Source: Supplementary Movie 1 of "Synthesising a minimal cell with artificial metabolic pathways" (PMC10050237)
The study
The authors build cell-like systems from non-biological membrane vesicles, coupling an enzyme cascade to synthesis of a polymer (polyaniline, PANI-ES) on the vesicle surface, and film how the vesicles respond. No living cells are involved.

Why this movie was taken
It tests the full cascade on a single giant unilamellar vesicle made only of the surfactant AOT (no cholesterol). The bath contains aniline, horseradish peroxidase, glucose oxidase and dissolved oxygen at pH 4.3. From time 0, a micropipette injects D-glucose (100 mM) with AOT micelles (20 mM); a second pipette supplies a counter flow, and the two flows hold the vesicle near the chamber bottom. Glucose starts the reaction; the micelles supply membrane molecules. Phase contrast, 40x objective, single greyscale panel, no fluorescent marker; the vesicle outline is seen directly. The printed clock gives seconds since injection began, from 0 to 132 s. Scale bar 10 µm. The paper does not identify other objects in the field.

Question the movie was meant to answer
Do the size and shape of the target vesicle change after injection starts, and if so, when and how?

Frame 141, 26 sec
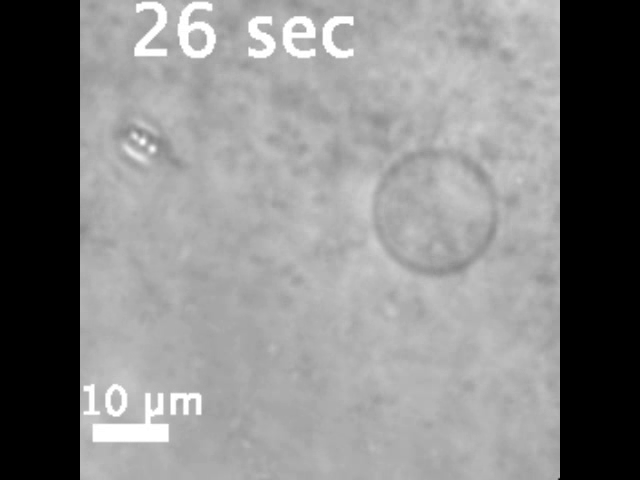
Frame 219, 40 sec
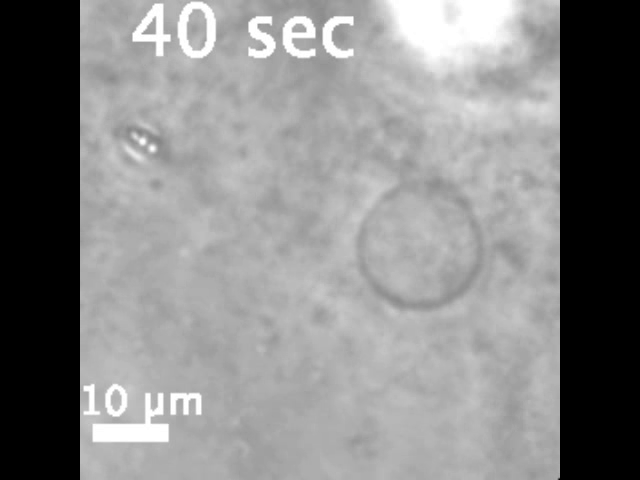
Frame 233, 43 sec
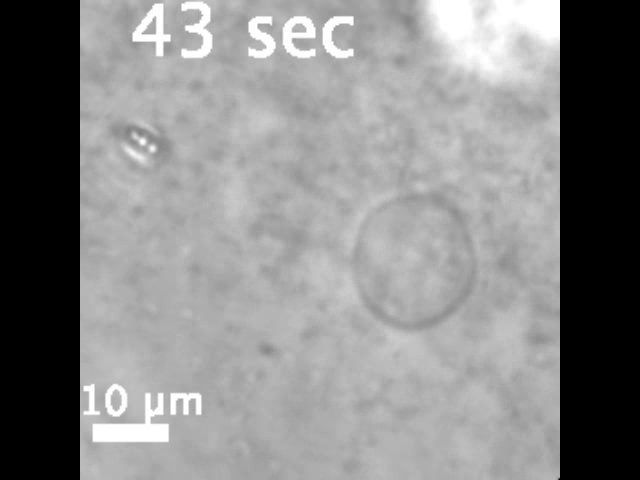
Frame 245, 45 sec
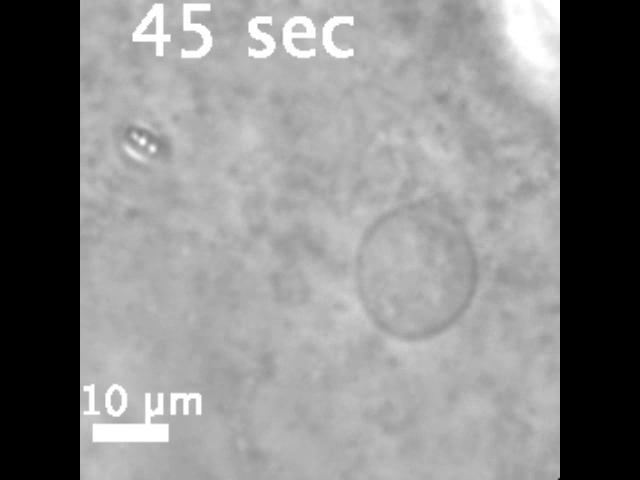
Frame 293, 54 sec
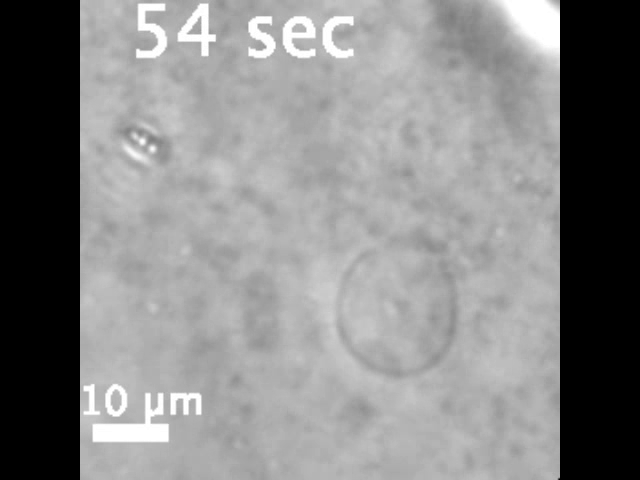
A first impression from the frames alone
The lag ends within seconds of the bright object's closest appearance, so delivery rather than chemistry may set the onset. Seen: the vesicle is still round at 37 to 40 s. The large bright object is most prominent in the field at about 40 to 41 s, and the first oval is clear by 43 s. The long axis points roughly toward the object, and the later narrow pole faces it. Inference: if the object is the injection pipette tip, or marks the injected stream, the roughly 40 s lag may be the wait for an effective micelle and glucose dose, not the time needed to build up peroxide and PANI-ES. Against a strict link, the object also shows at the field edge at about 15 to 17 s and 34 s without deformation, though less of it is visible then. The background does not identify it.

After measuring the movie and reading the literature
Bright object's approach coincides with vesicle shape change
In one filmed artificial vesicle, a large out-of-focus object, probably a pipette, swings near at about 40 seconds just as the vesicle starts to lengthen, but this single coincidence cannot show cause, and the paper's own controls show that reaction chemistry can account for a delay of this size.

The tests that could settle this claim (tracer dye, stepped pipette distance, an uncropped field identifying the object) cannot be run on these files. What follows rests on one coincidence in one vesicle.

The coincidence is real. An AOT vesicle stays round for nearly 40 s after injection begins, then its aspect ratio rises from 1.007, with a kink at 38.3 s (36.9-39.4), to 1.10 by 43 s. A large bright object enters at 38.2-38.9 s and is nearest, 9-10 um from the membrane in projection, at 40.0-42.1 s. The first reader proposed that arrival of an effective dose, not chemistry, ends the lag.

Several measurements weaken that link. The kink precedes the closest phase, though not demonstrably the object's entry. In the one earlier visible approach to a 15-17 um gap, at 15-17 s, the vesicle stayed round. The long axis lies about 30 degrees off the object's bearing in all four windows. After onset, elongation rate shows no detected relation to gap or object area.

Others favour a link. Ellipticity steps up as the object enters. Vesicle drift is highest of ten windows at 40.5-46 s, and background flow below the vesicle appears faster at 39-50 s, though that tracking is weak. Aspect ratio dips while the object is out of view at 48-51 s. A mechanical nudge or a micelle boost to an already primed membrane therefore remains possible.

The paper's controls, on other vesicles, speak more directly to the lag. In a tube, polyaniline takes tens of seconds to form (Fig. 2e). With nearly the same pipettes, direct peroxide shortens the lag to about 20 s and less bath aniline lengthens it (Supp. Fig. 2-2); aniline is not in the injected stream. Model-1 has no transport step and fits the mean of six vesicles. A first glucose dose at 39 s could hardly act within seconds.

I therefore judge the lag mainly reaction-limited (about 65%), with its cause in this particular vesicle untested. The object is probably a pipette, by inference; which one is unknown. If so, tip-vesicle distance was not constant as the Methods state, which may have shifted the visible onset of this one example. None of the five other movies showed such an object in sampled frames, so repetition is not testable. Verdict: observation partly confirmed, interpretation not supported, interest low.

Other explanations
1. First effective glucose dose arrives only at about 40 s (first reader), about 6%. For: coincidence within 1-2 s. Against: PANI-ES takes tens of seconds after mixing (Fig. 2e), too slow for a 0-4 s response; the vesicle was already drifting away from the object at 0.56 um/s by 8-17 s, so some flow had reached it (which pipette's is unknown).

2. Membrane already primed with PANI-ES, and stronger micelle supply from the nearer tip let visible uptake begin, about 12%. For: coincidence; faster flow; glucose should diffuse faster than micelles (general knowledge). Against: no later relation to gap; small 3-D distance change; the object may be the counter-flow tip.

3. Mechanical: hidden excess area drawn into an oval by stronger flow or the moving tip, about 15%. For: ellipticity steps as the object enters, drift and background flow highest then, AR dip when it leaves, possible 1% radius rise first. Against: axis about 30 deg off; 0.64 um/s drift at 30-34 s had no effect; elongation persists and grows to AR about 1.6 by 70-71 s with the gap near 30 um.

4. Imaging artefact, about 2%: not for the oval, since contours follow the visible rim; possible for the 1% radius rise.

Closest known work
Nearest: PMC10050237 (source, opened): same vesicle and movie; attributes the lag to PANI-ES formation and gives direct-H2O2 and aniline series. Left as new: only the single-vesicle coincidence and the evidence that tip-vesicle distance was not constant; neither changes the paper's conclusion.

PMC9224789 (opened, keyword passages): review describing AOT vesicle growth with polyaniline and AOT micelles (its ref. 88) and microinjection-driven shape change; no onset-versus-delivery statement found.

PMC7441142 (opened, keyword passages): calcium from a micropipette; contact versus 3-5 um distance changes a giant vesicle's response. Same: pipette position matters. Differs: phospholipid, calcium, far smaller distances, no growth lag.

Searches did not return the authors' earlier micro-injection papers, so those were not read.

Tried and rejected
Background flow tracking: the unfiltered version gave 0.32 um/s downward at 40-46 s against 0.00-0.04 before, probably biased by fixed pattern. With the pattern removed, downward flow existed before onset too in most windows, and the lower region rose to 1.4-1.9 um/s at 39-50 s; peaks were low (0.05-0.2) and other regions inconsistent. Counted as weak evidence against my reading, not as a measurement. Prolate-formula surface area was too noisy for onset timing. Raw AR against gap gives rho 0.73, but both rise with time and the sign is opposite to closeness driving growth. Contours after about 71 s discarded. Other movies as distance controls: no object visible.

